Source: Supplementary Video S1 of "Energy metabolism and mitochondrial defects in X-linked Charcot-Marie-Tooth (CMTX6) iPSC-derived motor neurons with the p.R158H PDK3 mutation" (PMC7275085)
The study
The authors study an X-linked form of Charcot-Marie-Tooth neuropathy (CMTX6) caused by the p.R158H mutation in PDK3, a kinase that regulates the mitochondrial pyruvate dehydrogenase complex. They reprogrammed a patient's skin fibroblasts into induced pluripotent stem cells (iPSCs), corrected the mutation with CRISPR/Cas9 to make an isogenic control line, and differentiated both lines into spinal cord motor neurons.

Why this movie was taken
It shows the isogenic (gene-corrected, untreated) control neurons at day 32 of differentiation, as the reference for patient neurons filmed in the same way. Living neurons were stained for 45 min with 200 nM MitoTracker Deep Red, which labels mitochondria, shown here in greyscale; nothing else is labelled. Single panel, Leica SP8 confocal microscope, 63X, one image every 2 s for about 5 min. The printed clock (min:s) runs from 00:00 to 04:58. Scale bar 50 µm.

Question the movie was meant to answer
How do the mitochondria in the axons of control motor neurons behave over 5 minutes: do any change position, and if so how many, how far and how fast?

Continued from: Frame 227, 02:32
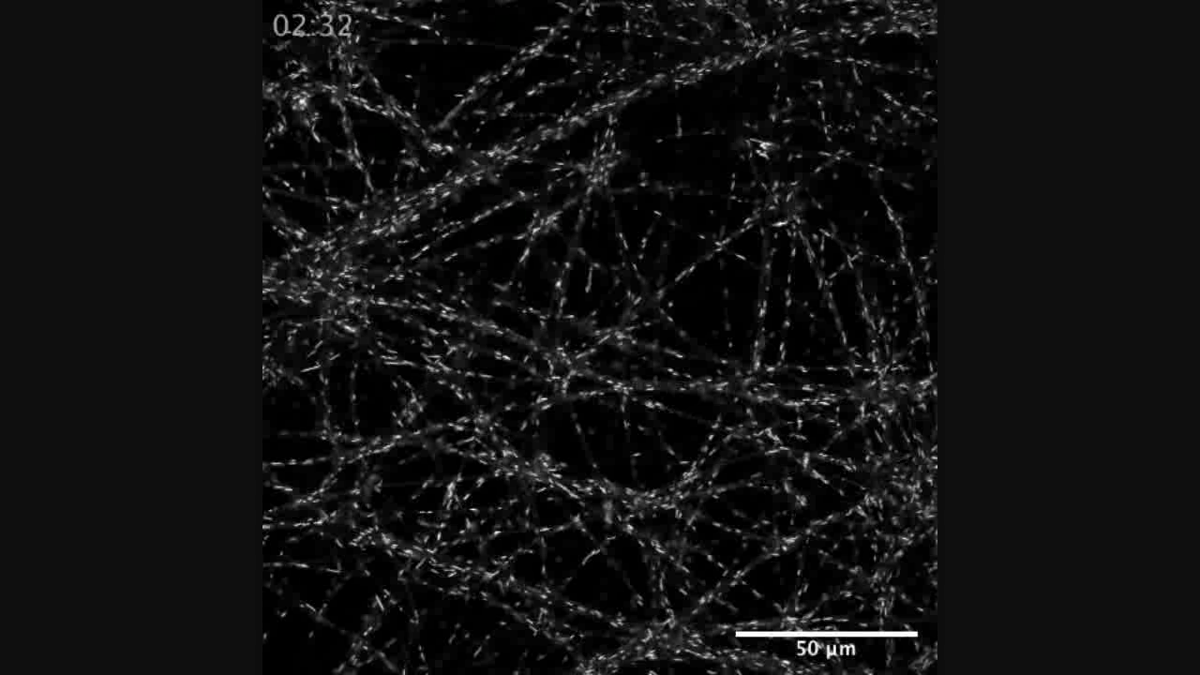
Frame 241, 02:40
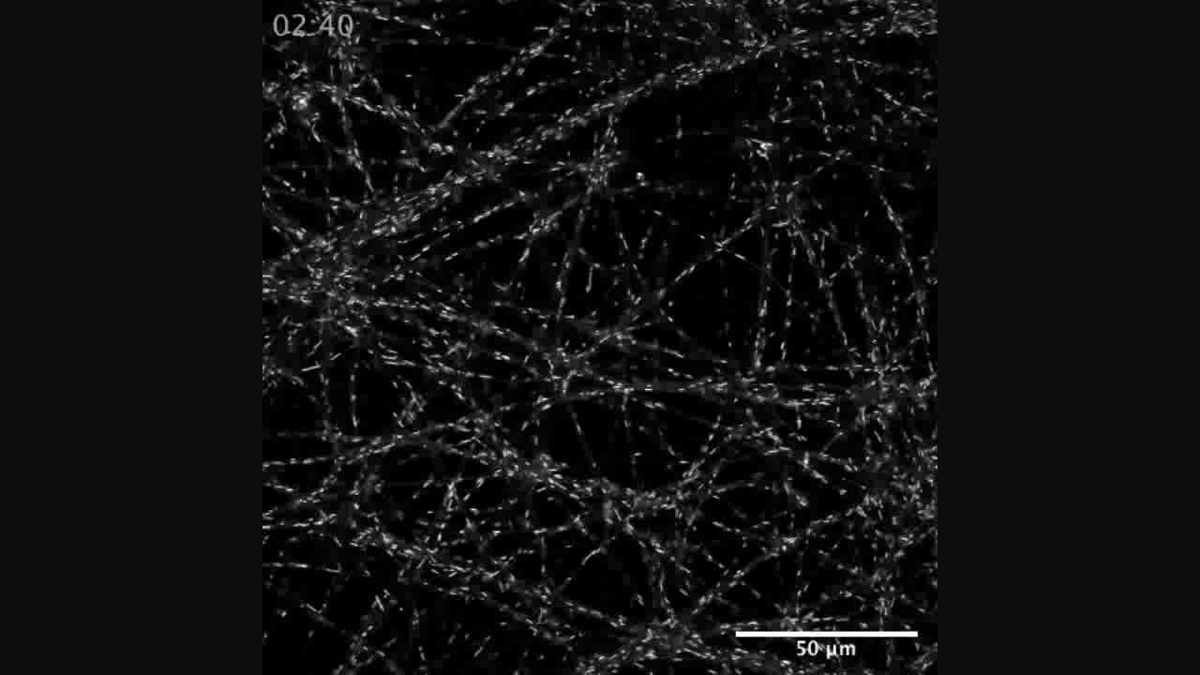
The axons keep most of their mitochondria docked for another 8 s, with at least two in clear runs. In the mesh below the left-hand junction, the mitochondrion that set off at 02:26 moves about 6 µm further. It passes stationary rods on its path, which again suggests that docked organelles do not block the track. On a right-hand fan neurite another starts upward from the horizontal bundle at about 0.65 µm/s. An earlier run on that path, at 00:40, went down, so it carries traffic in both directions. This is expected if both kinesin and dynein work there, but it could also be two axons lying together.

The long rod on the side branch between the upper-central and central junctions and the bright cluster above the right-hand fan both hold their places, although steady transport at 0.5 µm/s would have carried them about 4 µm.

A compact bright body reappears beside the upper-central junction at 02:40, having been absent at 02:38, with no visible approach along an axon. It is probably the earlier body drifting back into focus, though a second object cannot be ruled out. I would not count it as axonal transport.

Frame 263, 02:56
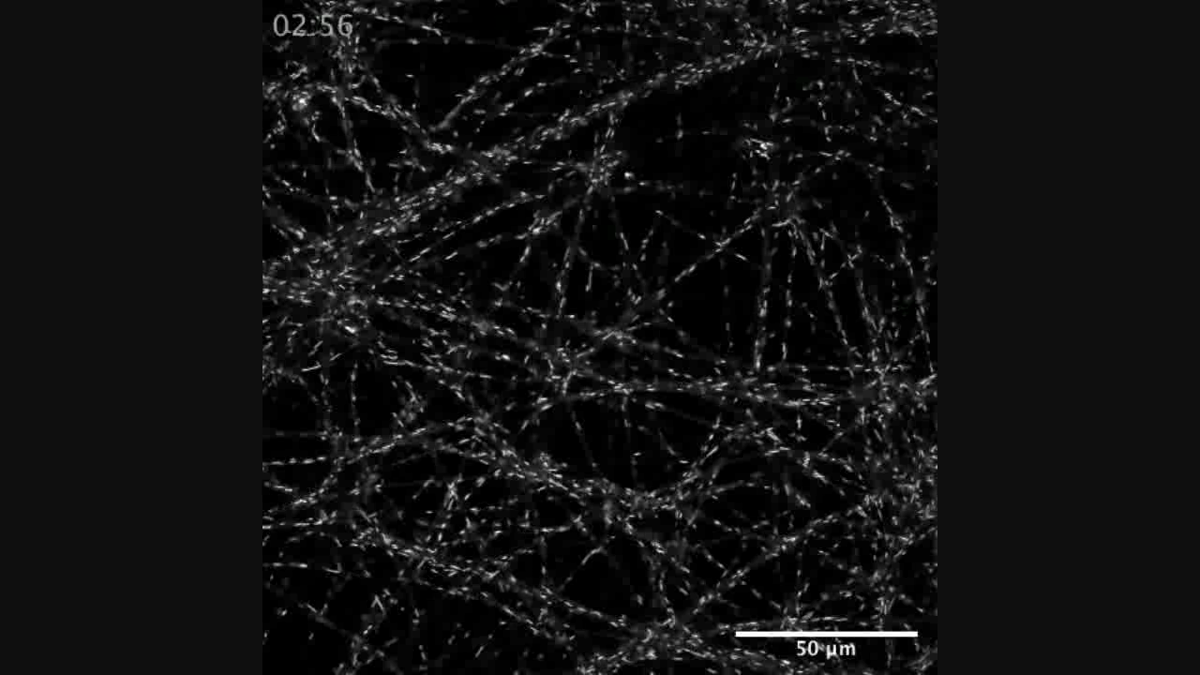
The axons keep most of their mitochondria docked for another 16 s while at least three travel. The run in the mesh below the left-hand junction goes on for another 12 µm or so at about 0.8 µm/s, and the one climbing the right-hand fan neurite covers about 11 µm at 0.65 µm/s. A bright mitochondrion enters a short neurite leading into the crowded right-hand bundle and moves about 9 µm toward it. Each passes stationary neighbours and keeps to its own path, as motor-driven cargo would.

A long oblique rod just below the left-hand junction holds its place and angle, although steady transport at 0.5 µm/s would have carried it about 8 µm. The cluster above the right-hand fan and the long side-branch rod also stay put. Anchoring fits them better than brief pauses.

At the lower edge of the left-hand junction, a small group of mitochondria becomes slightly brighter by about 02:48. Arrival of an organelle, overlap of neighbours or a focus change could each explain this.

The compact body beside the upper-central junction ends about 3 µm closer to the junction, with most of the shift made by about 02:48. A single short step followed by rest fits jostling or drift better than sustained transport.

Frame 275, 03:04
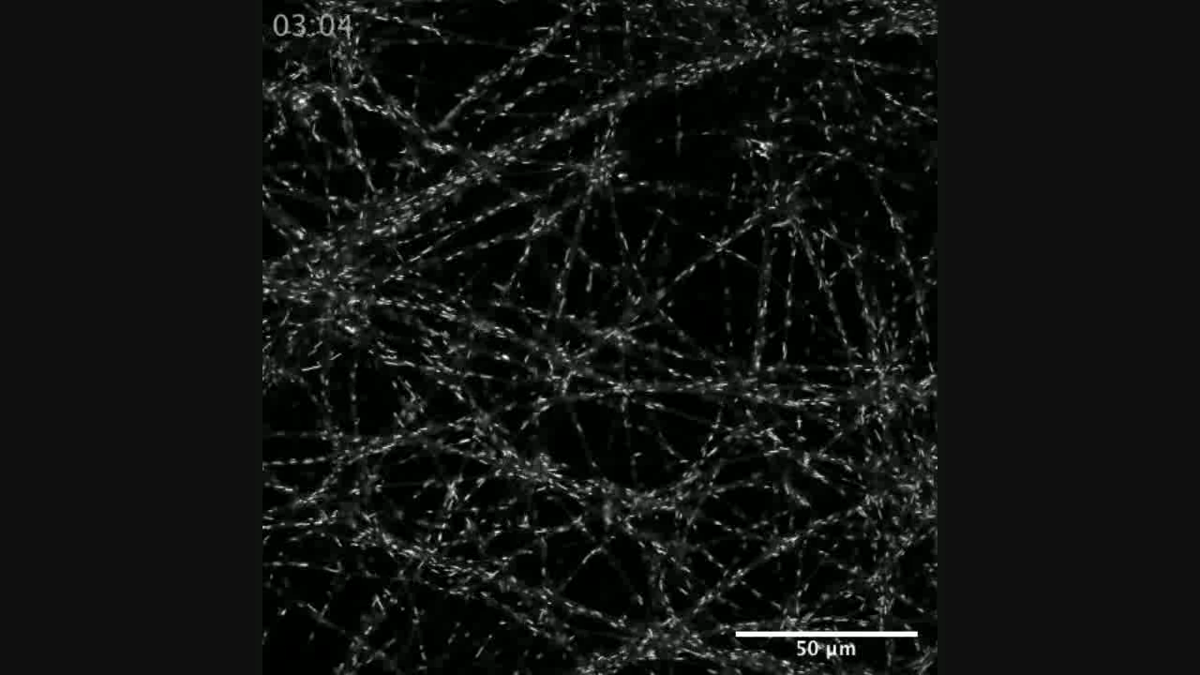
The axons keep most of their mitochondria docked for another 8 s, with deliveries continuing past them. The bright mitochondrion heading into the crowded right-hand bundle covers about 6 µm, passing a stationary one, and the organelle climbing the right-hand fan neurite moves about 5 µm. Both hold their speed, near 0.7 µm/s, so their motors are staying engaged.

The long oblique rod just below the left-hand junction keeps its place and angle, and the bright cluster above the right-hand fan also stays put, although steady transport at 0.5 µm/s would have carried each about 4 µm. That adds a little to the case for anchoring, but does not exclude stalled motors.

The mitochondria that brightened at the lower edge of the left-hand junction remain there but are slightly less bright by 03:04. This makes overlap or a focus change at least as likely as an organelle arriving.

The compact body beside the upper-central junction edges another 1–2 µm toward the junction, mostly by 03:00, then nearly stops and looks smaller. Two short steps in the same direction leave a brief motor pull possible, but drift or jostling still fits, and no axonal track links them.

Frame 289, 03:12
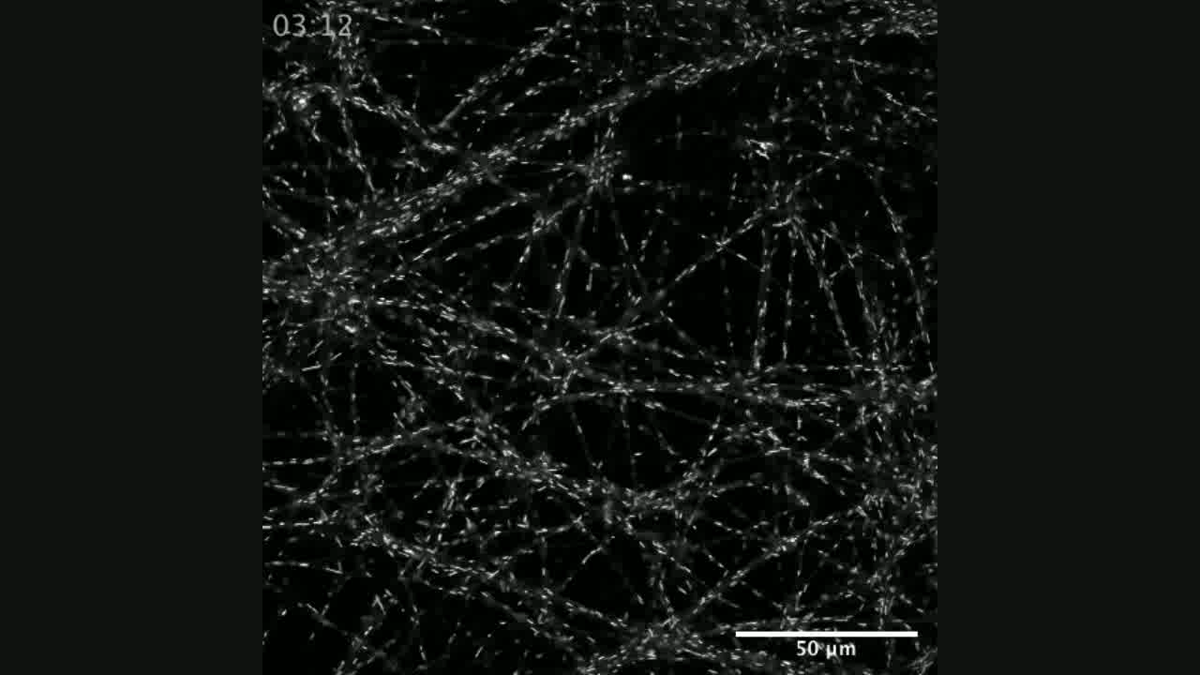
The axons keep most of their mitochondria docked for another 8 s, but a fast run begins on an almost empty neurite where it is easy to see. On the thin diagonal neurite crossing beneath the right-hand fan, a small mitochondrion sets off at about 03:04 toward the crowded right-hand bundle. It covers about 9 µm in 8 s, near 1.1 µm/s. The run entering that bundle along the short neurite ends at about 03:10. Between the left-hand and central junctions, another mitochondrion starts toward the central junction at about 0.7 µm/s.

The long oblique rod just below the left-hand junction keeps its place and angle, and a bright mitochondrion in the bundle running from that junction toward the central one also stays put, although steady transport at 0.5 µm/s would have carried each about 4 µm. Moving and stationary organelles thus lie within the same bundle, possibly even in one axon.

The compact body beside the upper-central junction brightens by about 03:08 and stays bright, ending roughly 1 µm farther from the junction. This small reversal weakens the case for a directed motor pull and favours jostling or drift. Its brightening most likely reflects better focus.

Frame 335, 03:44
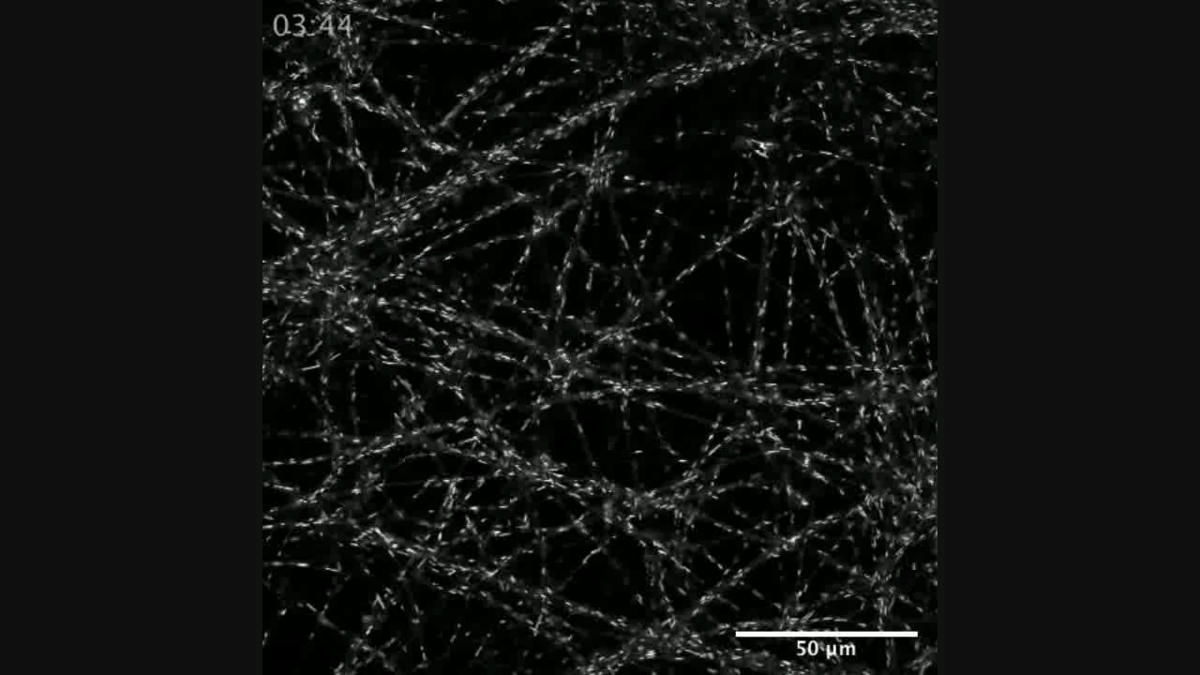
The axons keep most of their mitochondria docked for another 32 s while several others travel tens of micrometres. The small one on the diagonal neurite beneath the right-hand fan keeps on toward the crowded right-hand bundle, reaching about 45 µm in 40 s, about 1.1 µm/s, with no visible pause. In the bundle from the left-hand to the central junction, another moves about 14 µm toward the central junction by 03:32. In the mesh below, a second mitochondrion takes the same neurite and direction as the run that began at 02:26, from about 03:22 at about 0.9 µm/s. Repeated use in one direction fits steady supply along one axon, though two organelles are too few to show it.

On the neurite descending from the upper-central junction, a bright punctate mitochondrion stays put, and the long rod on the neighbouring side branch also holds its place, although steady transport at 0.5 µm/s would have carried each about 16 µm. The cluster above the right-hand fan stays in place and about as bright.

The compact body beside the upper-central junction is bright at 03:18, gone by 03:22 and back at 03:44, with no path along an axon. This favours movement through focus.

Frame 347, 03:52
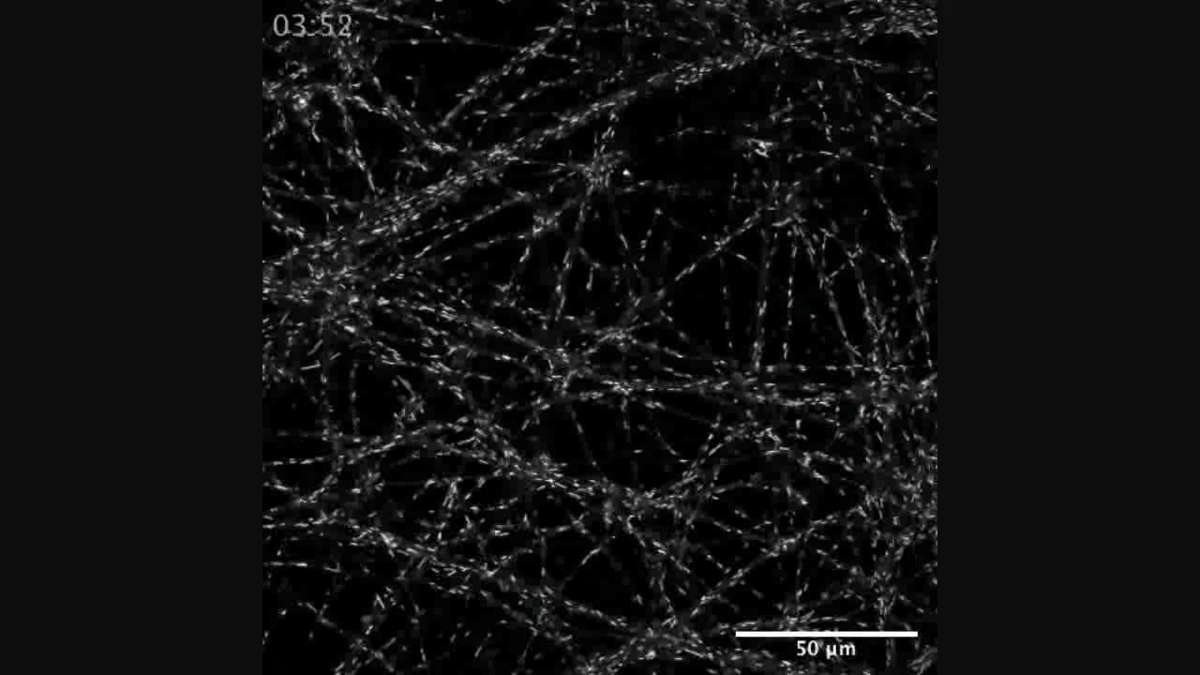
The axons keep most of their mitochondria docked for another 8 s, with no visible redistribution. In the mesh below the left-hand junction, the second mitochondrion on the neurite used since 02:26 moves on for about 7 µm at 0.9 µm/s. Nearby, another that started at about 03:38 moves at a slower 0.5 µm/s. Neighbouring neurites thus carry cargo at different speeds at the same moment, which could reflect different motors, loads or microtubule tracks.

The cluster above the right-hand fan holds its place, although steady transport at 0.5 µm/s would have carried it about 4 µm. Where the fan's neurites run down into the crowded right-hand bundle, a row of rods on a crossing neurite also keeps nearly the same spacing. Anchoring fits these best, with stalled motors as the alternative.

The compact body beside the upper-central junction stays visible, dims briefly at 03:50 and is bright again at 03:52, with no approach along an axon. Such rapid blinking fits an object bobbing through the focal plane, so it still does not count as axonal transport.

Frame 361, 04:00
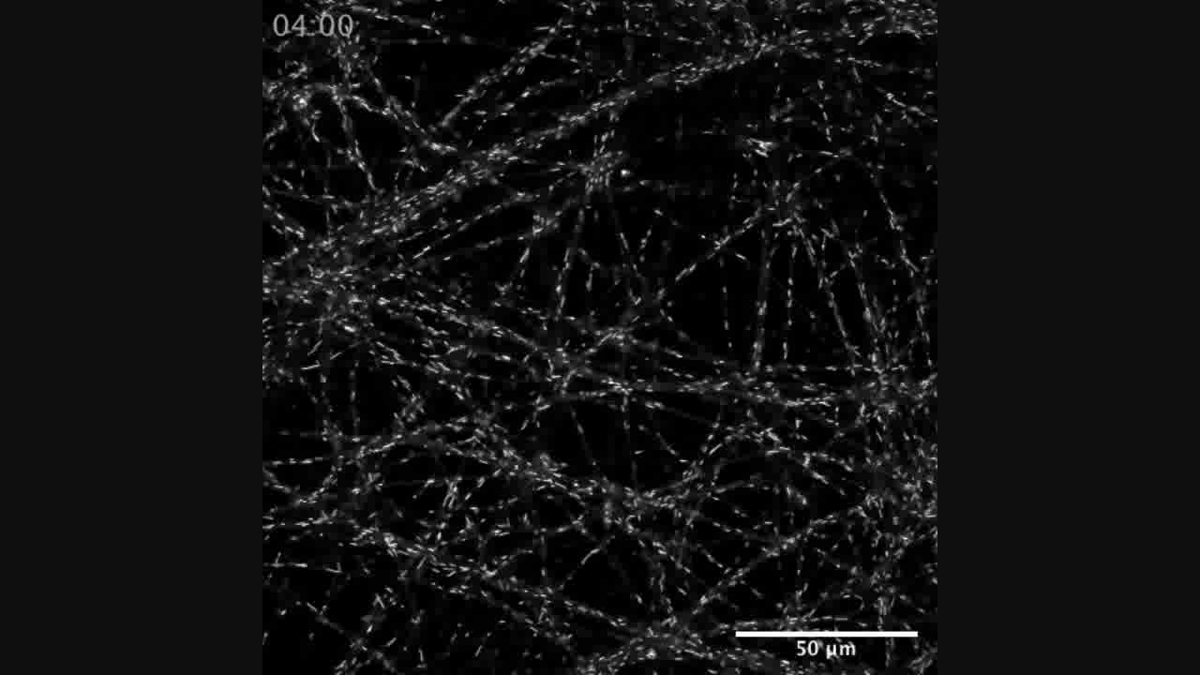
The axons keep most of their mitochondria docked as the recording reaches four minutes, and transport is still active. On the short neurite leading into the crowded right-hand bundle, a second mitochondrion sets off in the same direction as the one at 02:42 and covers about 6 µm in 6 s, near 1 µm/s. In the mesh below the left-hand junction, the slower run that began at about 03:38 continues at about 0.5 µm/s. Runs this late show that the motors have not stopped for lack of ATP during imaging.

The long oblique rod just below the left-hand junction keeps its place and angle, as does a group of steep, closely spaced rods in the neurite mesh further below, although steady transport at 0.5 µm/s would have carried each about 4 µm. A rod in the same place and at the same angle was noted at 02:56, so it has probably been held for more than a minute. This favours anchoring over a brief pause but does not rule out stalled motors.

The coarser pattern at 04:00 affects the whole field and is not evidence of movement. The compact body beside the upper-central junction stays bright and nearly still, so it again shows no sustained transport.

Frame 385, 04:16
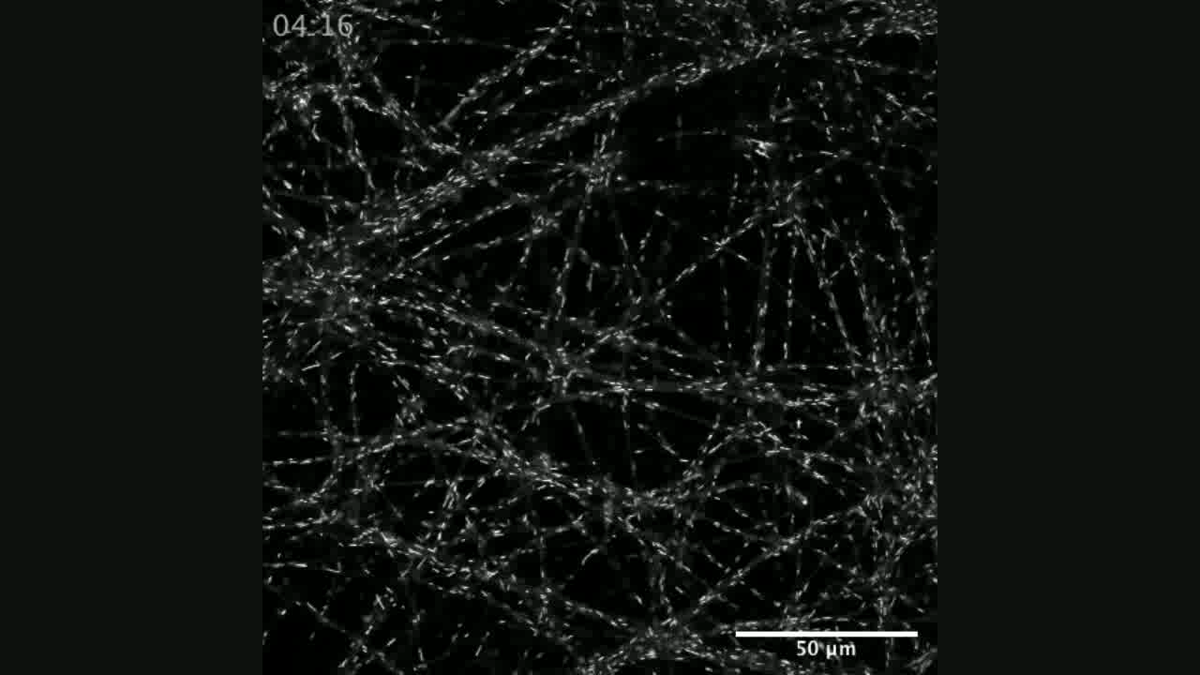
The axons keep most of their mitochondria docked for another 16 s while others run. The second mitochondrion heading for the crowded right-hand bundle moves about 7 µm more and stops at about 04:08. From about 04:04 a small one moves along the thin diagonal neurite beneath the right-hand fan, away from that bundle at about 1 µm/s. The 03:04 run on that path went the other way, so it carries mitochondria in both directions at similar speeds. In a single axon that would mean both kinesin and dynein traffic, but two thin axons side by side would look the same.

The group of steep, closely spaced rods in the mesh below the left-hand junction keeps its arrangement, and the cluster above the right-hand fan holds its place, although steady transport at 0.5 µm/s would have carried each about 8 µm. Anchoring gains a little over a brief pause, but stalled motors remain possible.

The compact body beside the upper-central junction shifts 1–2 µm toward the junction at about 04:12 and is much dimmer by 04:14–04:16. With no path away, movement in depth still fits better than axonal transport.

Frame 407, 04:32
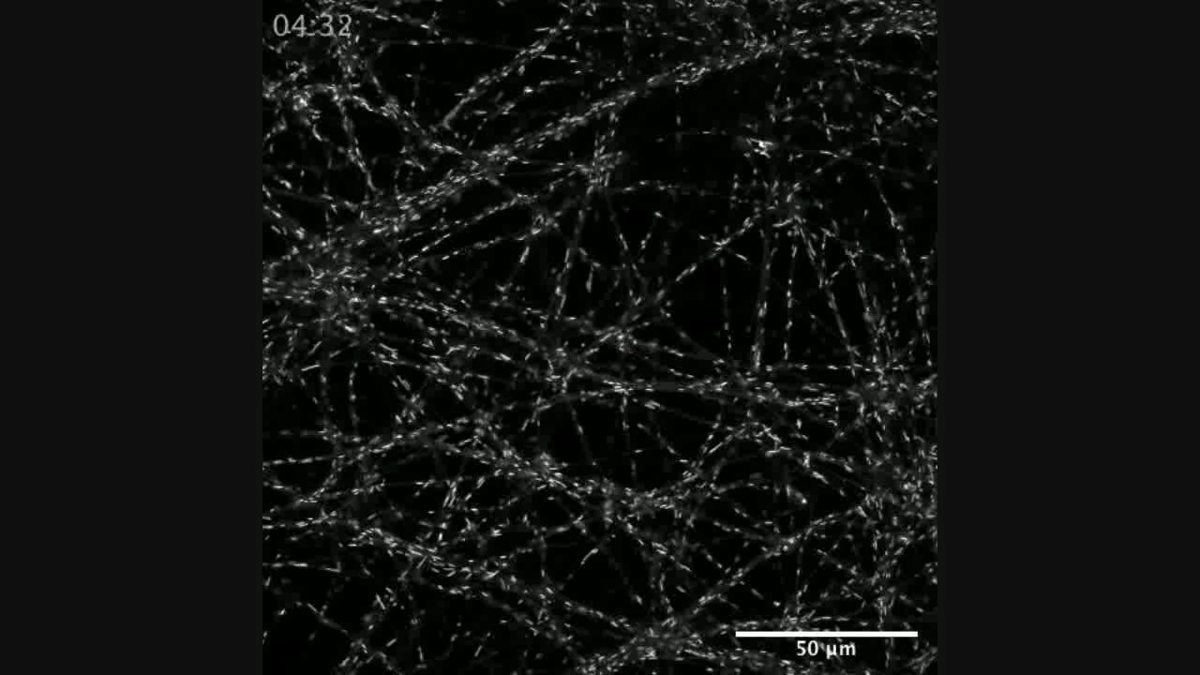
The axons keep most of their mitochondria docked for another 16 s, with several runs in progress. The small mitochondrion on the thin diagonal neurite beneath the right-hand fan continues away from the crowded right-hand bundle at about 1 µm/s. From 04:20 another moves along the neurite that fans from the left-hand junction, covering about 12 µm toward that junction in 12 s. This is the path and direction of the run seen at the very start, so that neurite carries repeated traffic toward the junction.

Below the bundle running right from the central junction, a short oblique group of mitochondria holds its place and angle. So does a rod near the neurite crossing to the upper right of that junction, although steady transport at 0.5 µm/s would have carried each about 8 µm. The cluster above the right-hand fan also stays put. Anchoring still fits best, with stalled motors as the alternative.

The compact body beside the upper-central junction is bright again at 04:18–04:20 and gone by 04:22, with no path along an axon, so bobbing through focus remains likelier than transport.

